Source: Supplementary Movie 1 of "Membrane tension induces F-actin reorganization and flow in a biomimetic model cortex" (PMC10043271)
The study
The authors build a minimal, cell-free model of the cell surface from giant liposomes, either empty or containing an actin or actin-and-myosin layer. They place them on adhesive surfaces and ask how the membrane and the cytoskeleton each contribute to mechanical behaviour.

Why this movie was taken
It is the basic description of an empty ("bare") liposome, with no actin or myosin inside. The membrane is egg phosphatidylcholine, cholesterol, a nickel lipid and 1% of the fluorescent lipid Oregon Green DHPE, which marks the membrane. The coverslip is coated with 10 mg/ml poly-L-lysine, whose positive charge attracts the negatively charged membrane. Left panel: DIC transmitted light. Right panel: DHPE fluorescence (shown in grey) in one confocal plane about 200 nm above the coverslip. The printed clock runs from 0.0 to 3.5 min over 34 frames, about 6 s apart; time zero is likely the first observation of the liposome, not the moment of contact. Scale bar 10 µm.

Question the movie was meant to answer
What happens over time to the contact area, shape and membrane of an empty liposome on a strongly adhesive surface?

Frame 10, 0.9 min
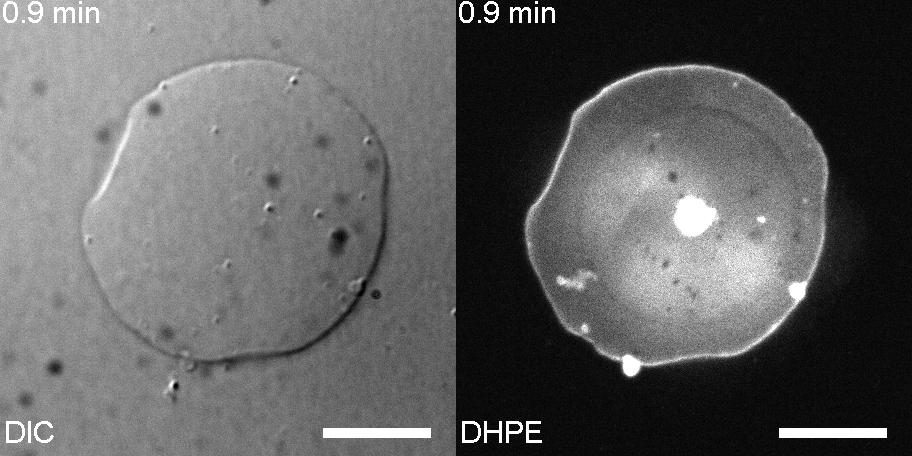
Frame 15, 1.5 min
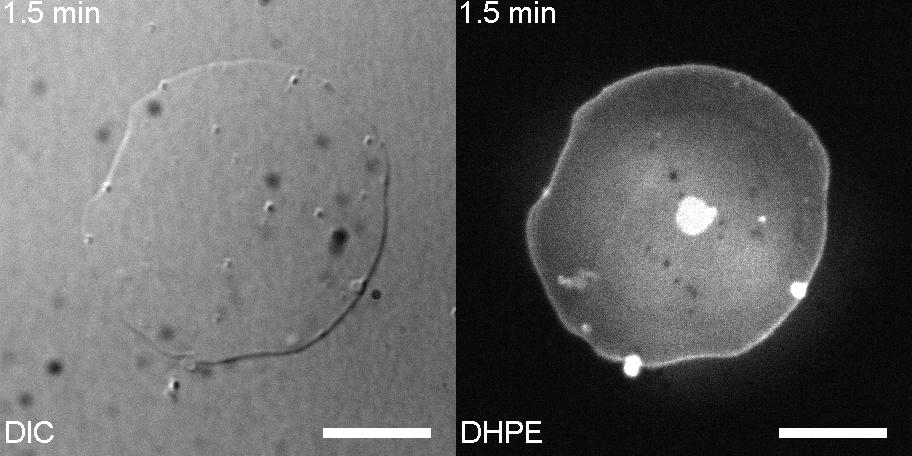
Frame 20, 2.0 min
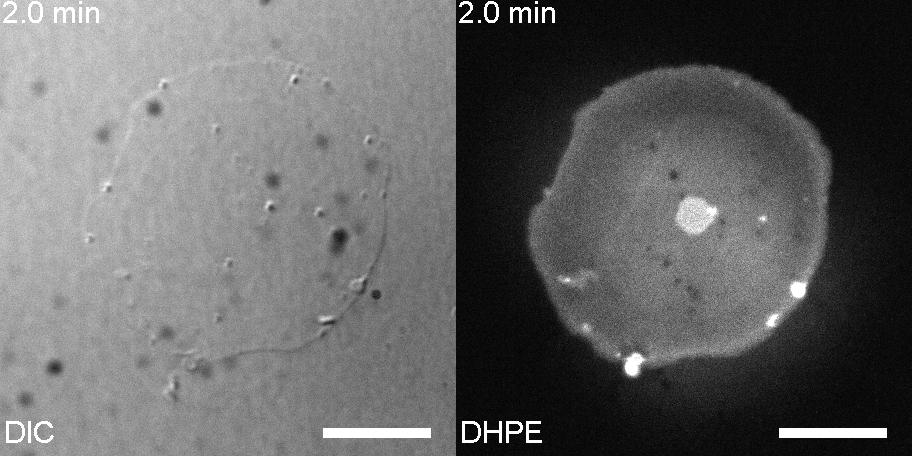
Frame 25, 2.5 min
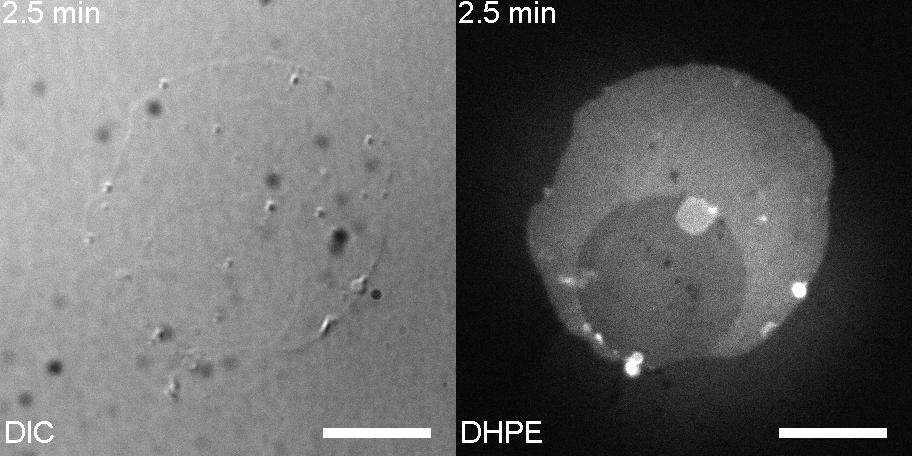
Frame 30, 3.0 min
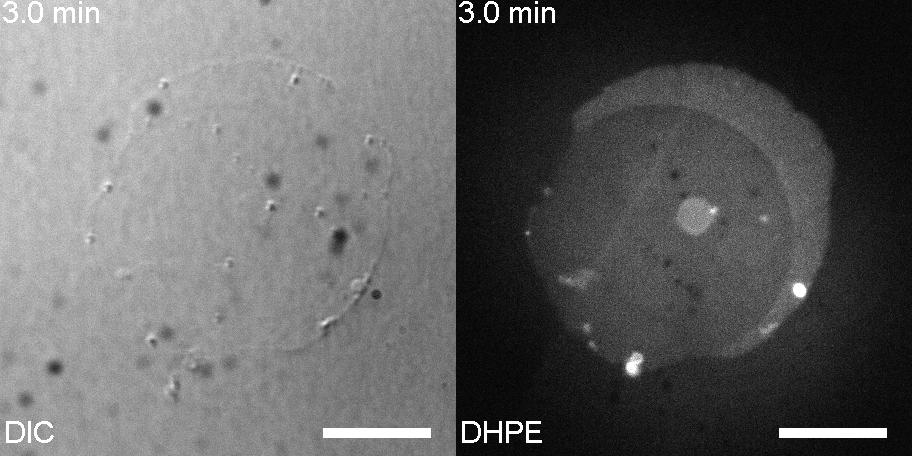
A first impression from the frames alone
Graded lipid film leaves the liposome more than a minute before the roof opens. Seen: DHPE appears on dark glass from about 0.8 min, extends 6-9 µm from parts of the rim by 2.0 min, and keeps spreading while the contact itself dims. It has no sharp front. Known: an advancing supported bilayer usually has a defined edge, whereas transfer of single molecules or a dilute film would look graded. Inference: anionic DHPE, or lipid as a dilute film, may move onto polylysine. Spreading of 6-9 µm in about 70 s gives an apparent diffusivity of roughly 0.1-0.5 µm²/s, as an order of magnitude. Such loss would change both membrane area and composition before rupture. It also means that some dimming of the contact may be dye loss, not bleaching.

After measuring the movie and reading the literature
Liposome lipid reaches glass before visible rupture
In both of the two lipid-labelled liposome movies, a faint film of fluorescent lipid spreads onto the surrounding polylysine-coated glass before any tear can be seen, whereas the authors describe this leak as part of the tearing.

First, what cannot be tested here: with one dye, no bleaching control and no FRAP, neither the carrier (dye alone, whole lipid, residual oil) nor the cause (charge, tension, an unseen small defect) can be settled.

What is seen, in 2 of 2 lipid-labelled liposomes, is fluorescent lipid on the glass outside the rim before any visible rupture. In the bare liposome the roof opens at 2.1 min. With contrast raised, a halo starts at the upper left and lower right near 0.8 min, about 75 s earlier, and perhaps sooner at a notch on the right where a bright object confuses the reading. By 2.0 min it reaches about 6-7 µm. In the actin liposome of Movie 7 it appears by 50 s and lasts until rupture at about 6.5 min.

It is unlikely to be stray light. Early out-of-focus haze fades before the halo rises. A small fixed spot stays dark as the halo fills round it, and in both movies a straight line stops the halo; the actin channel of Movie 7 has no step there. In Movie 7 the first 1-2 µm may still be membrane, because the actin outline is smaller than the lipid outline.

The profile has no sharp front, unlike the bilayer skirt the authors show at a lower polylysine dose. Before rupture the lower-right side fits diffusion with about 0.2 µm²/s, the reader's order of magnitude. Against this, a straight ramp fits the right side better, linear front motion fits as well, fitted start times are late, and Movie 7 is slower and slowing. Diffusion is consistent, not proven. The halo grows at the same rate just before and just after the pore, then slows. In Movie 1 it is strongest where the rim stalled, but in Movie 7 it surrounds an advancing rim, so I drop that as a rule.

The authors report lipid leakage to the glass in Supplementary Fig. 13, from this liposome and others (N=6), and assign it to pore opening. Their averaged curve is already about a quarter risen at pore onset, with wide error bars. What is left as new is the lead before the visible pore, the graded spreading and the actin-liposome case.

The reader's inference that dye loss dims the contact is only partly upheld: the halo accounts for about 15% of the loss, a lower bound, and the contact brightens again in frames 20-23. Loss of membrane area is untested. Charged-lipid transfer between vesicles is known; ten searches found no open report of this form.

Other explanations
Scattered or out-of-focus light: about 3-5%. For: such a skirt exists in frames 1-5, and nearest bins in Movie 7 may include membrane. Against: the skirt falls before the halo rises; spots and straight lines cut the halo; the actin channel shows smooth haze with no step.
Membrane overhanging the rim: about 3%. Against: same line test; halo persists after the roof has gone.
Advancing supported bilayer: about 5%. For: Supplementary Fig. 1B shows a skirt before rupture at 1 mg/ml PLL. Against: that skirt has a sharp ragged edge and plateau; this one is graded.
Free dye or monomers in solution: about 3%. Against: solution diffusion would erase the gradient in seconds (established knowledge) and would not stop at a line. Short hops with re-adsorption remain possible.
Leak caused by the visible pore only (the paper's wording): about 5%. An unseen earlier rim defect is a stronger version, perhaps 25%: DIC contrast reaches its floor near 1 min (Supplementary Fig. 9C), close to the lower-right and upper-left onset.
Display rescaling: about 1%; far background stays at 10-12 levels.

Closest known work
PMC10043271 (opened; source) is the nearest: same liposome, same leak to glass, N=6, assigned to pore opening. Left as new: the explicit lead before the visible pore (2 of 2 movies), the graded spreading, the fixed line that stops it, and the actin-liposome case.
PMC5626757 (opened at passages): spontaneous charged-lipid transfer between small vesicles, rate depending on headgroup and chain; no solid surface or spreading film.
PMC6081385, PMC8706551, PMC12080341 (openings only): charged giant vesicles, adhesion shapes, haptotactic vesicles; no lipid shed onto a substrate in the text shown.
From memory, not tested: Solon et al. 2006 (vesicles surfing by lipid transfer to a charged bilayer). Ten searches found no closer open paper.

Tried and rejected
Stray light: rejected by spots and fixed line. Jump in halo rate at pore opening: not found (0.044 vs 0.043 per frame), though the rate falls to 0.027 late. Sharp bilayer front: not found. Square-root over linear front motion: not resolved. General link to stalled rim: dropped, Movie 7 speaks against it. Full dye mass balance: fails (clipping, no bleach correction, halo leaves the field). Bleaching vs dye loss: not separable; the basal sheet decays with about 174 s after the pore. Movies 2, 8, 9: no lipid channel. Side note, untested: a fixed threshold on the dimming contact makes measured area fall after frame 28 although the outline stays, so part of the late drop in Fig. 1d may be a threshold effect.

